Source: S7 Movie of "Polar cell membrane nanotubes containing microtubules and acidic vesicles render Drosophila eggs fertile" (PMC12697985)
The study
The authors use genetics and live imaging of cultured Drosophila egg chambers to study the polar cells, two specialised follicle cells at the centre of the border cell cluster, late in oogenesis. They ask how the shape of these cells changes while the micropyle (the sperm entry channel of the eggshell) forms, and which cytoskeleton components matter.

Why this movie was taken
It is one of a drug series. A stage 12 egg chamber is filmed in medium with 66 µM nocodazole, which depolymerises microtubules; companion movies use DMSO, 132 µM nocodazole, or 66 µM with Spastin overexpressed in polar cells. Green is GFP driven by upd-Gal4, specific to polar cells (caption: UAS-GFP; main text: UAS-mCD8-GFP, a membrane form). Grey is transmitted light, probably DIC. Single panel, spinning disk microscope. Methods give one frame per 2 min; the caption gives about 2 h in total. No clock is printed. Medium was replaced after every hour of imaging. Scale bar 20 µm.

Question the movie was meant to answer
What happens to the shape and extent of the GFP-labelled polar cells over time at this nocodazole dose?

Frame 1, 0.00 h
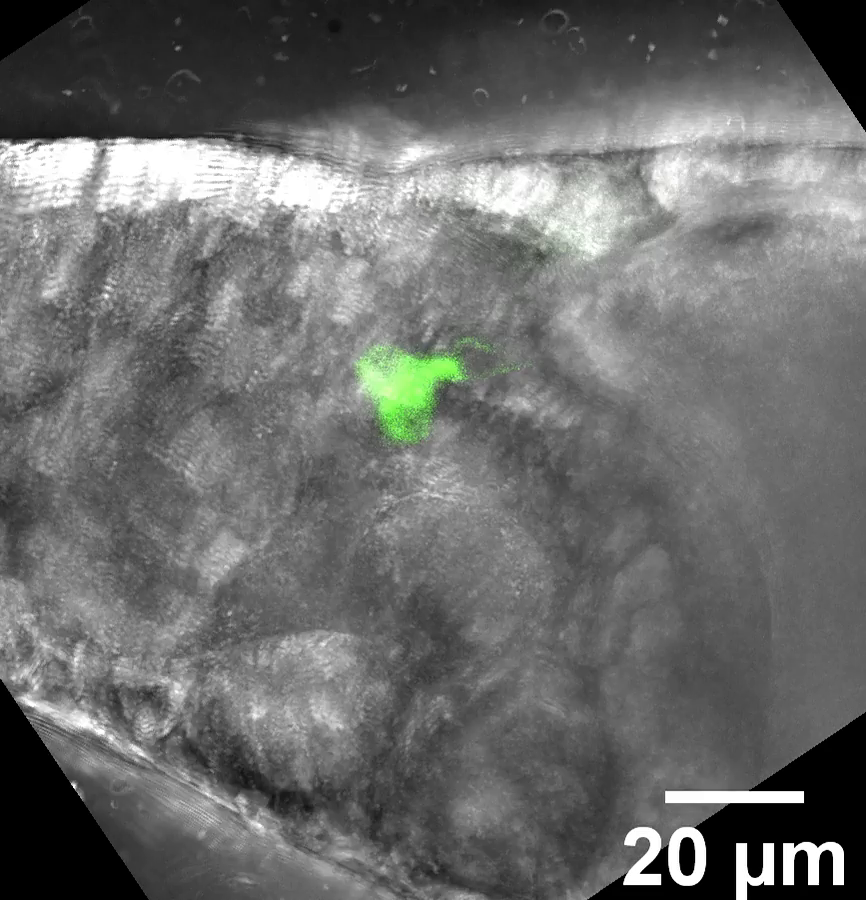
The two polar cells sit at the anterior end of the oocyte, in the border cell cluster that carried them there by migrating between the nurse cells several stages earlier. In late oogenesis, border cells and neighbouring centripetal follicle cells secrete the micropyle's eggshell, while the polar cells send a process toward the oocyte that is thought to keep the sperm channel open as shell is laid down around it. Microtubules could support such a process as stiff struts and as tracks for membrane delivery. Nocodazole blocks tubulin polymerisation and should weaken or remove them; in cultured stage 9 egg chambers, 2 µM weakened the microtubule focus in polar cells (PMC3396602). The movie tests whether the process can persist or grow under a much higher dose.

At this first time point the polar cells are already polarised. Upd-driven GFP fills two broad, touching lobes, probably the two cell bodies, together about 15 µm across. From them a stout stub points toward the smooth, yolk-filled oocyte, and fainter, thin strands continue roughly 8 µm beyond it. These strands may be separate fine processes, the edges of one thin process, or faint signal along the border of a neighbouring cell. The unlabelled tissue on the opposite side is probably shrinking nurse cells, as expected at stage 12. How long the drug has acted is unknown, so this shape is a starting point, not an untreated baseline.

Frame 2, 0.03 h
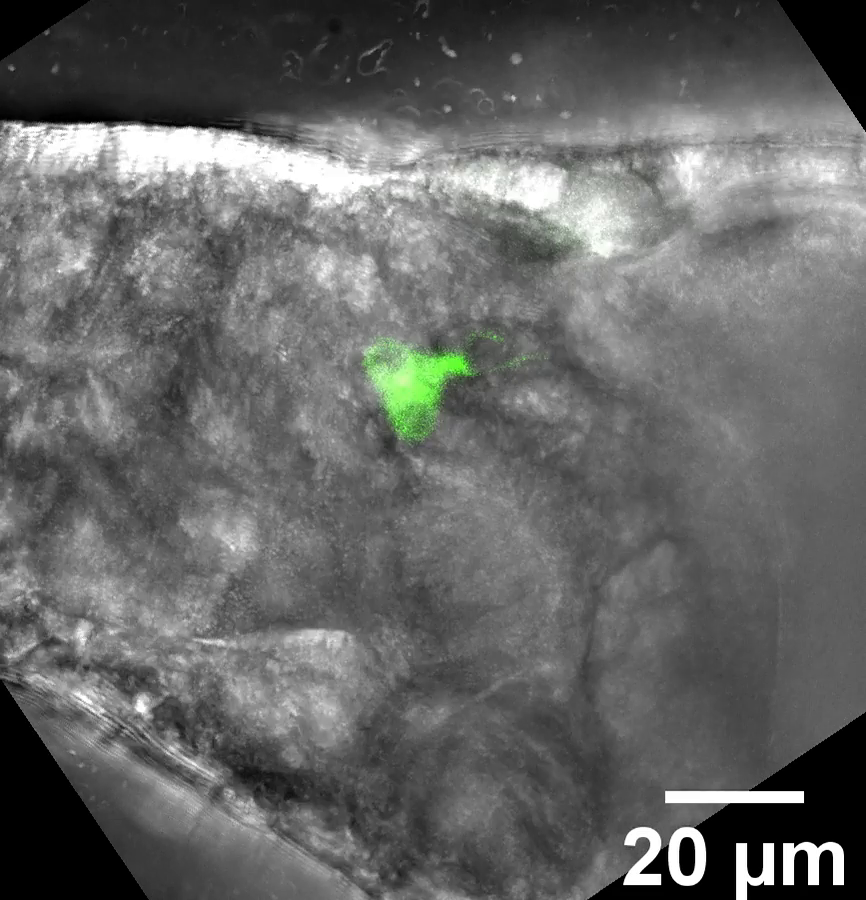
The polar cells keep their polarised shape over these two minutes: two lobes, with the stub still pointing at the oocyte, so the drug causes no abrupt collapse. The faint GFP strand on the oocyte side can now be followed about 11 to 12 µm past the stub, roughly 3 µm farther than before, while the cell bodies shift only about 1 µm the same way. This could be a small extension, but the surrounding tissue also shifted and its texture changed, so more of an existing structure may simply have come into the focal plane.

The two strands now diverge more clearly around an unlabelled gap several micrometres across, and in transmitted light the gap holds a darker oval body. They could be two fine processes or the edges of one, but the oval makes it at least as likely that they trace the border of a neighbouring cell, perhaps a border cell, either as polar cell membrane wrapped over it or as its own faint GFP. The outer lobe has a brighter rim around a dimmer centre, as expected if the GFP is the membrane form and a nucleus or cytoplasm lies inside.

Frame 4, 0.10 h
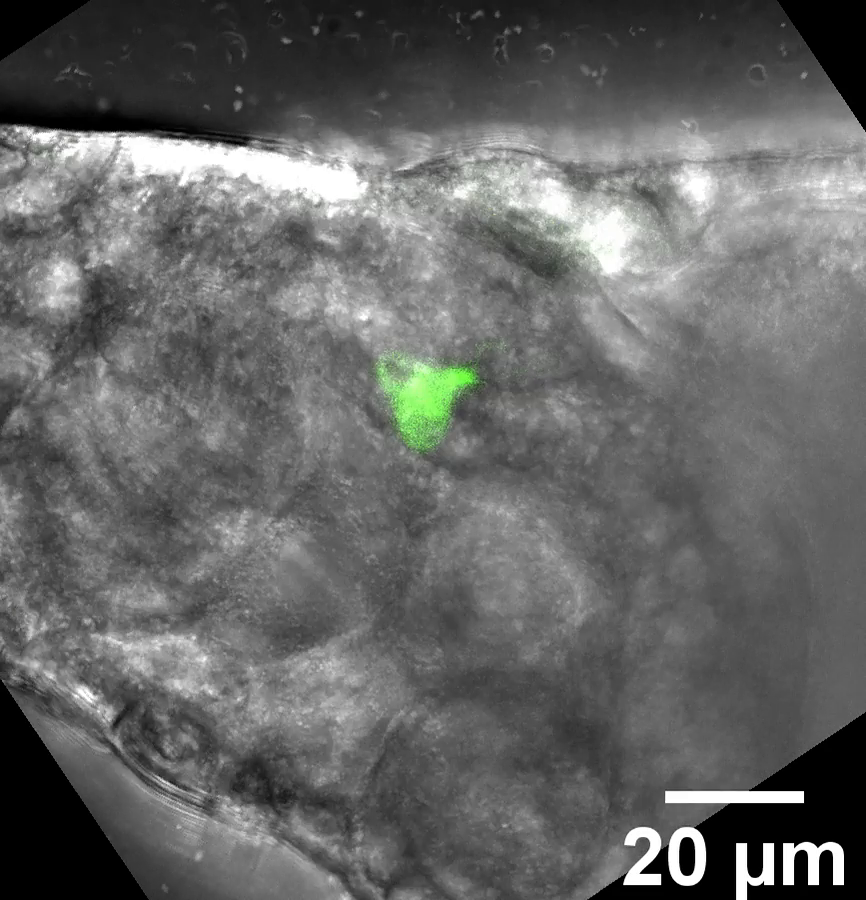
The polar cells keep their two bodies and the stub facing the oocyte, but the thin strands beyond the stub fade over these four minutes, down to a few faint specks on the oocyte side. If the strands are fine processes, nocodazole could cause this by making them withdraw before the thicker stub. However, they dim roughly in place, with no tip clearly drawing back. The cells have also moved about 2 to 3 µm with the chamber, and nearby cell borders have gone out of focus, so the strands have probably at least partly left the focal plane. That also makes a change in focus a likelier reason than growth for the extra length seen at 0.03 h.

The stub stays about as far ahead of the cell bodies and looks only slightly more tapered, so clear retraction is not established. The dim centre of the outer lobe, probably its nucleus, remains distinct.

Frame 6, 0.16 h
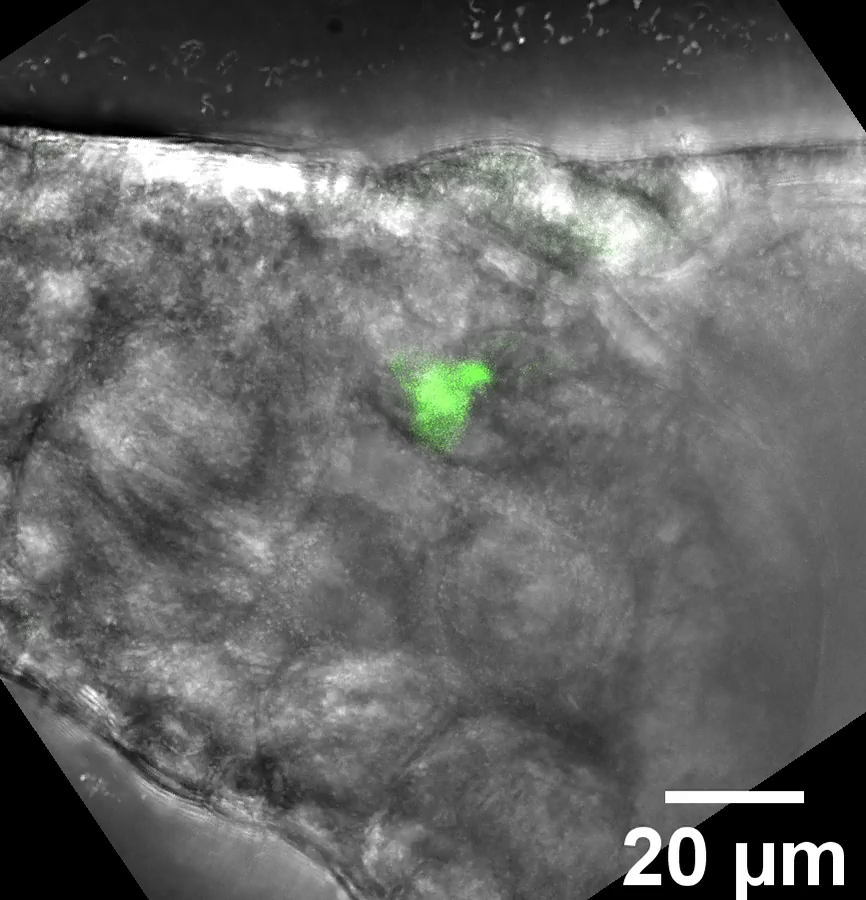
The polar cells keep their two bodies and their stub toward the oocyte, so about four more minutes in nocodazole bring no clear loss of polarity. The whole pair moves about 2 µm toward the oocyte, and the stub stays about as far ahead of the bodies. A rounded outline in the neighbouring tissue, possibly a nurse cell nucleus, shifts the same way by a few micrometres, so the polar cells are probably being carried by tissue movement rather than migrating.

The stub's tip becomes blunter and more knob-like. Its thin membrane extension could be softening without microtubule support, but the outer lobe also loses its bright rim and dim centre, as expected if the cells tilt or the focal plane passes off the nucleus. Faint GFP specks still reach roughly 10 µm past the stub, which weakens the case that the thin processes withdrew by 0.10 h; at least part of them probably persists, too faint or out of focus to trace.

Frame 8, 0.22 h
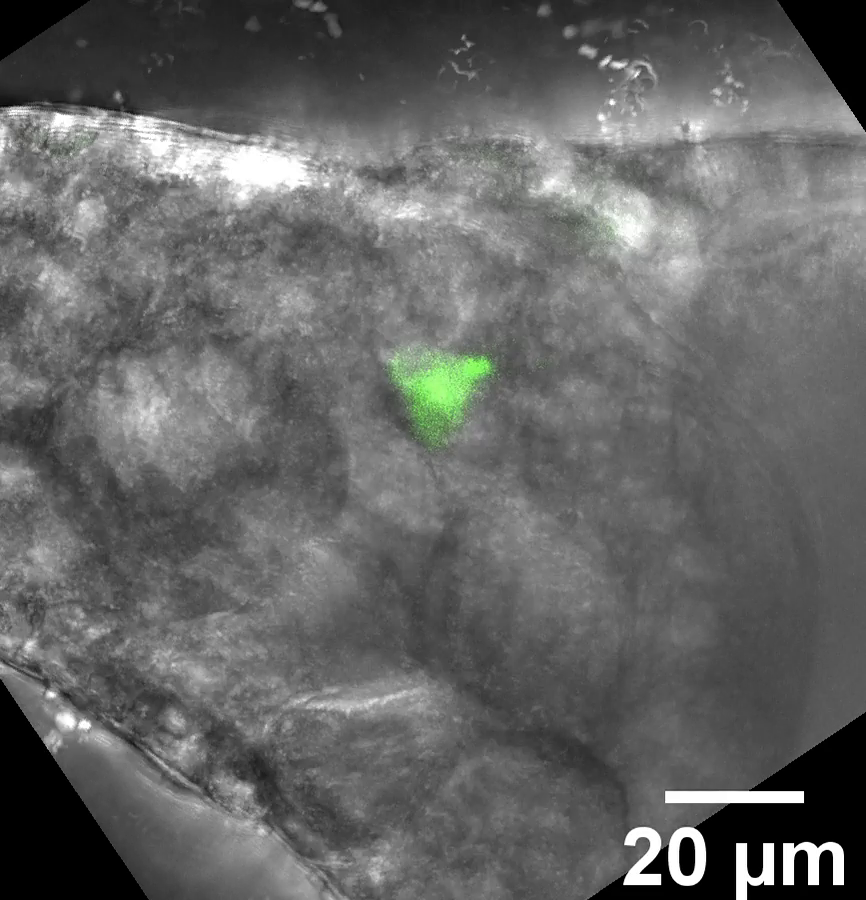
The polar cells stay polarised, and the faint strands outlast their fading at 0.10 h. About two minutes into this interval, GFP strands can again be traced past the stub toward the oocyte, along much the same path. Actin-based extensions can withdraw and regrow within minutes without microtubules, so speed alone does not exclude that. A return to the same path as neighbouring cell borders change focus fits a focal change better.

In the last two minutes the strands drop to almost nothing, and the pair takes on a more even triangular outline as GFP fills the notch between the outer lobe and the stub. The cells could be rounding up as microtubule support fails, with cortical tension pulling them compact. However, nurse cell borders and the follicle cells at the chamber edge change focus in the same step, so a tilt or a different optical section explains it at least as well. The stub's tip stays within about 1 µm of its earlier position, so there is no clear retraction.

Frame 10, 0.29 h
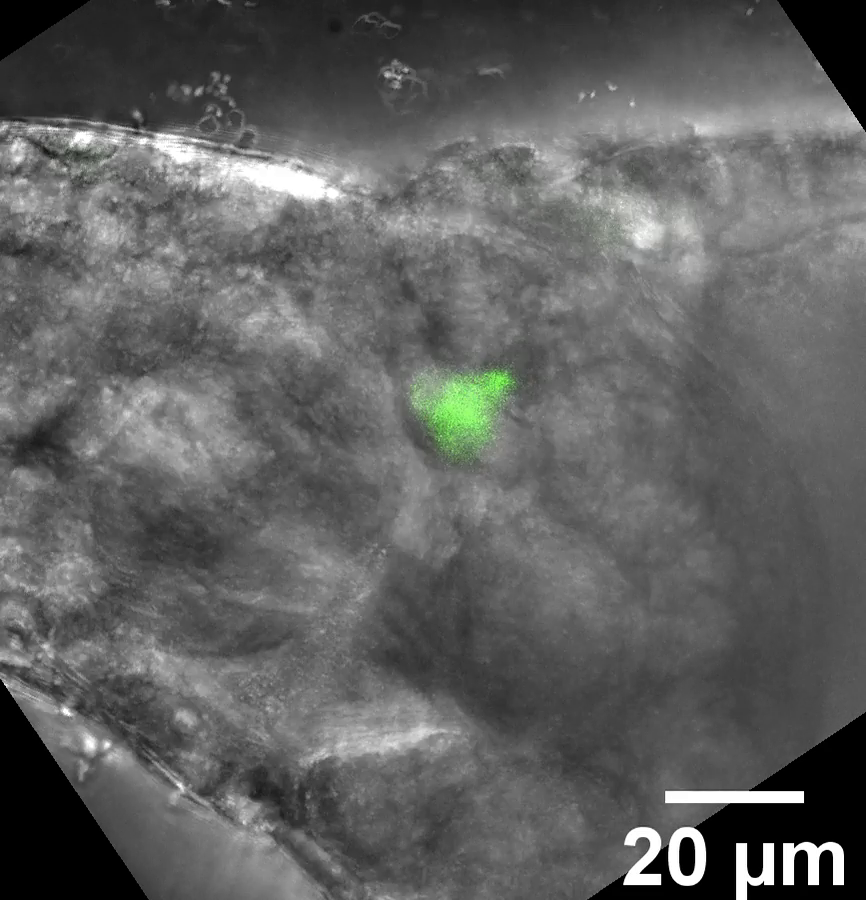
The polar cells hold their polarised form over these four minutes, so the rounding-up suggested at 0.22 h does not develop further. The pair still spans about 15 µm from the outer lobe to the tip of the stub. The end farthest from the stub becomes blunter, but this is a small change that a tilt could produce. Bodies and stub move together by about 4 µm, about equally in each two-minute step. Nurse cell tissue next to them moves roughly 3 µm the same way, while the follicle cells over the oocyte move less, about 1.5 to 2 µm. The cells are therefore probably being carried by a chamber that deforms or turns unevenly, though this match is too loose to exclude some movement of their own.

The strands beyond the stub are no longer traceable, and the stub dims slightly by the end. Withdrawal after microtubule loss is possible, but no tip is seen retracting and the tissue texture changes again with focus. Their reappearance after the earlier fading argues for waiting before calling this a loss.

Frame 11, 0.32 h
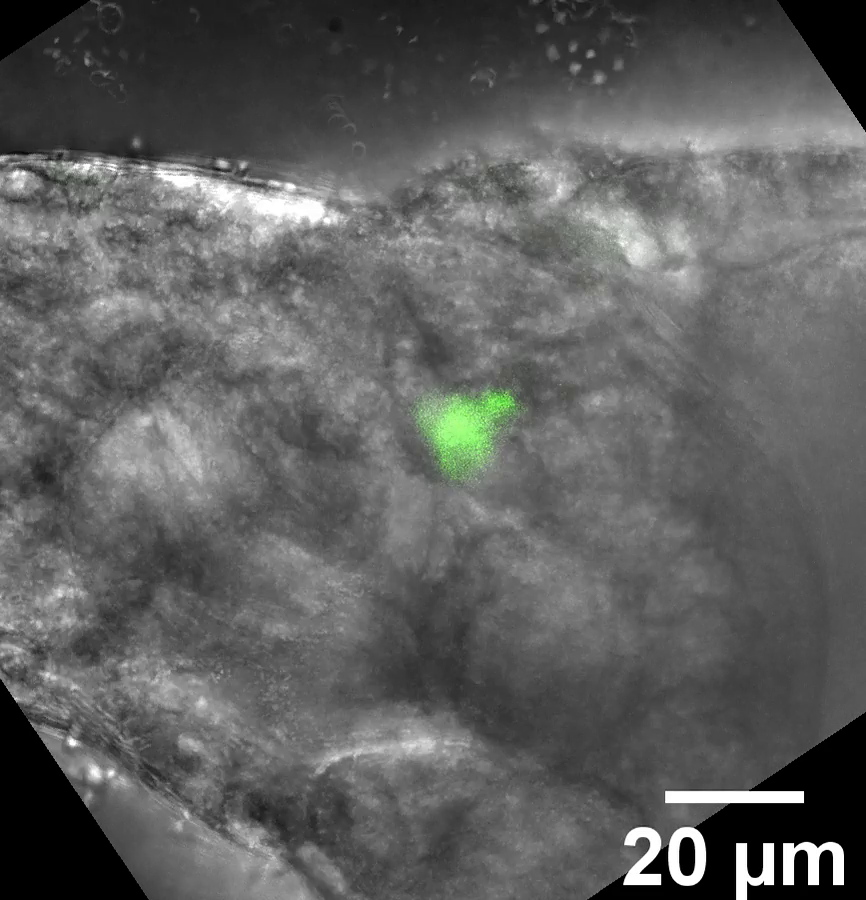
The polar cells keep their two-part organisation, with the stub still facing the oocyte, so these two minutes in nocodazole bring no collapse or measurable shortening. The pair still spans about 15 µm. The stub now stands out as a rounded knob behind a clearer notch. This weakens the case for rounding-up at 0.22 h, when GFP filled the notch: a cell losing its microtubule support would not be expected to recover its contour so quickly, so tilt or focus is the simpler cause.

Bodies and stub move together by about 3 µm, in the same direction as the follicle cells at both edges of the nurse cell region. The polar cells are therefore probably still being carried with the chamber. Nurse cell texture also changes, consistent with a new optical section.

The fine processes remain untraceable. Their absence is now more sustained, which fits gradual loss, but no withdrawing tip is seen and poor focus remains possible.

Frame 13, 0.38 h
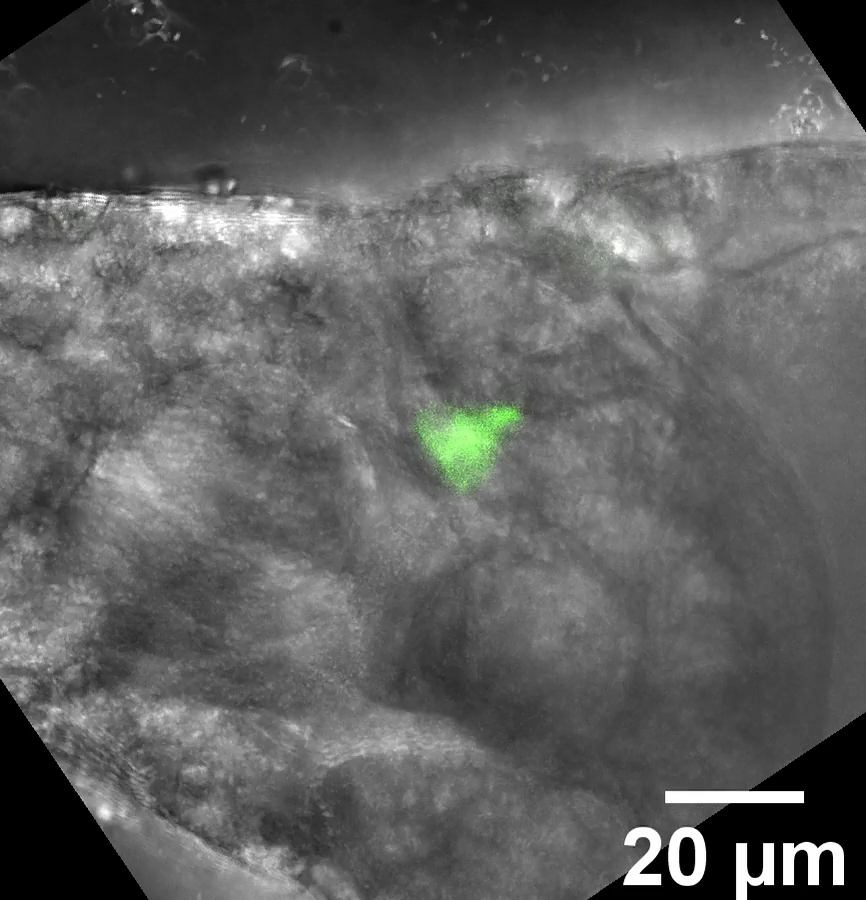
The polar cells keep their polarity through four more minutes in nocodazole, with the stub still facing the oocyte and the pair still spanning about 15 µm. The rounded knob seen at 0.32 h narrows to a tapered point within two minutes, and by the end the end of the pair farthest from the stub is also more pointed. Such quick reversals of tip shape, without shortening, suggest a changing view more than microtubule-dependent remodelling, so the knob was probably not a sign of collapse.

The chamber itself is moving unevenly. The polar cells are carried about 2 µm, whereas the nearby edge of the nurse cell region moves inward by up to about 5 µm, making the indentation between nurse cells and oocyte shallower. New nurse cell outlines also come into view, consistent with rolling or tilting. Shrinkage of the nurse cells or contraction of any remaining muscle sheath could contribute, but neither is shown.

No fine process is traceable past the stub. Withdrawal remains possible, but this changing section cannot establish it.

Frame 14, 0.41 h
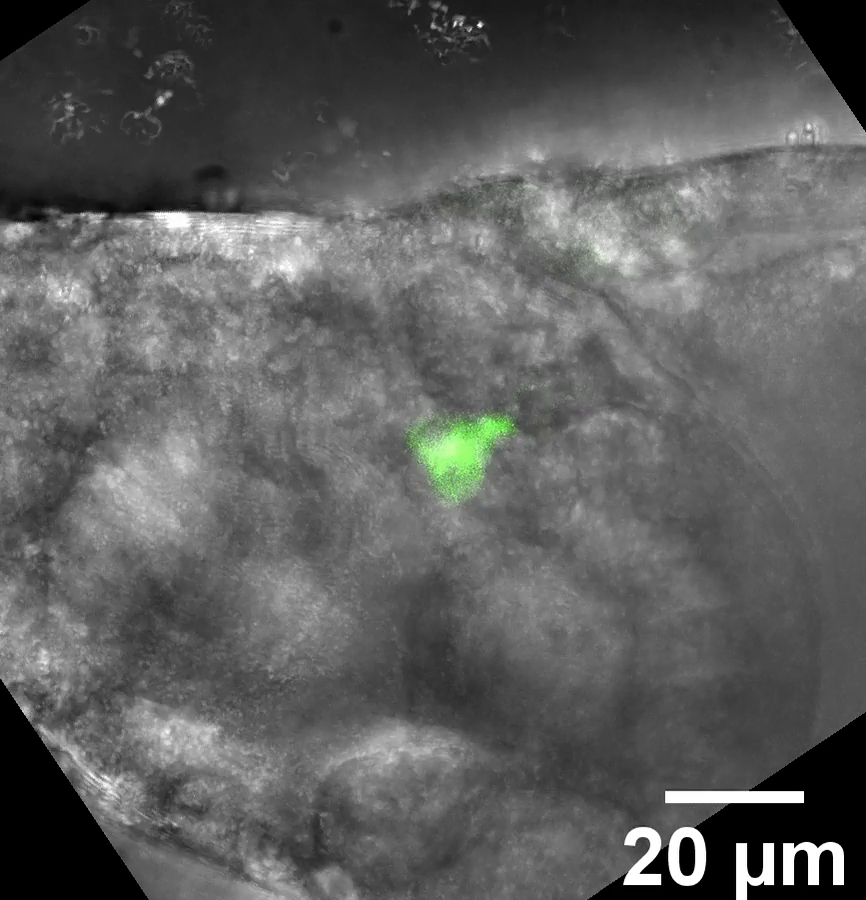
The polar cells keep their two-part form in nocodazole for another two minutes, with the stub still facing the oocyte and the pair still spanning about 15 µm. The stub's tip turns from a point back into a rounded knob. The knob seen at 0.32 h has therefore come, gone and returned without shortening, which fits a rocking view better than progressive softening of the process.

A few faint GFP specks reappear just past the stub, close to where the upper of the earlier strands lay. They are barely above background, but they hint that the labelled structure is still there, weakening the case for its withdrawal since 0.29 h.

The polar cells move about 2 µm, mostly deeper from the chamber edge and slightly away from the oocyte. The curved oocyte boundary and the follicle cells over the oocyte move by about the same amount in the same direction, so the polar cells are probably being carried. The nearby nurse cell edge moves inward by another 3 µm or so. Rolling, nurse cell shrinkage or muscle contraction could explain this larger movement; changing nurse cell outlines favour at least some rolling.

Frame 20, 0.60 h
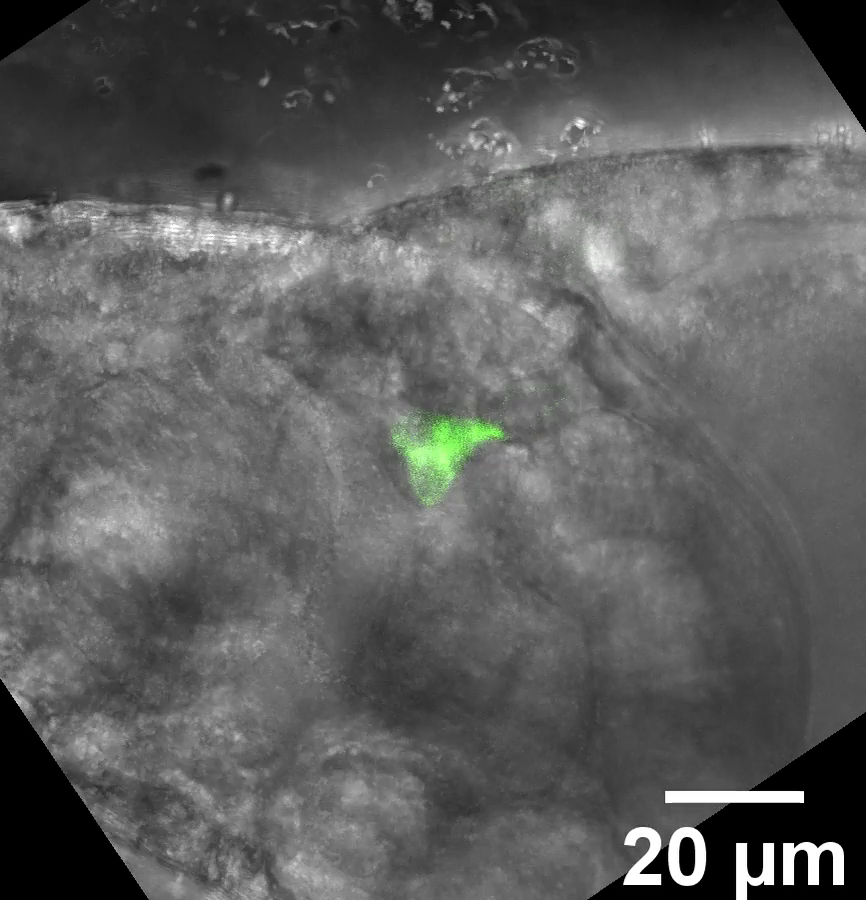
The polar cells begin to draw their stub out into a more slender process over these eleven minutes in nocodazole. The stub narrows from about 10 to 6 µm at 5 µm behind its tip, and its tip now stands about 2.5 µm clear of the broad bodies instead of about 1 µm. Unlike the earlier changes between knob and point, this taper persists through several successive frames. The pair spans about 16 µm, so overall length has hardly changed. A tilt could contribute, but the DMSO companion's polar cells also turn a broad stub into a narrow one, so this may be normal outgrowth continuing in the drug.

The faint GFP strands return, more coherently than before. From about 0.44 h they form a loop reaching roughly 9 to 10 µm past the stub, and in transmitted light it surrounds a body that looks like a single cell. The strands therefore probably trace a neighbouring cell, perhaps a border cell, more than fine polar cell processes. A dark seam along this cell's border runs from the stub's tip toward the oocyte.

The pair rocks, then moves about 3 µm away from the oocyte in the last six minutes, while the oocyte boundary shifts similarly. The nurse cell edge no longer moves inward and the indentation is distinct again, so the inward movement at 0.38–0.41 h was probably mostly rolling or transient contraction, not steady nurse cell shrinkage.

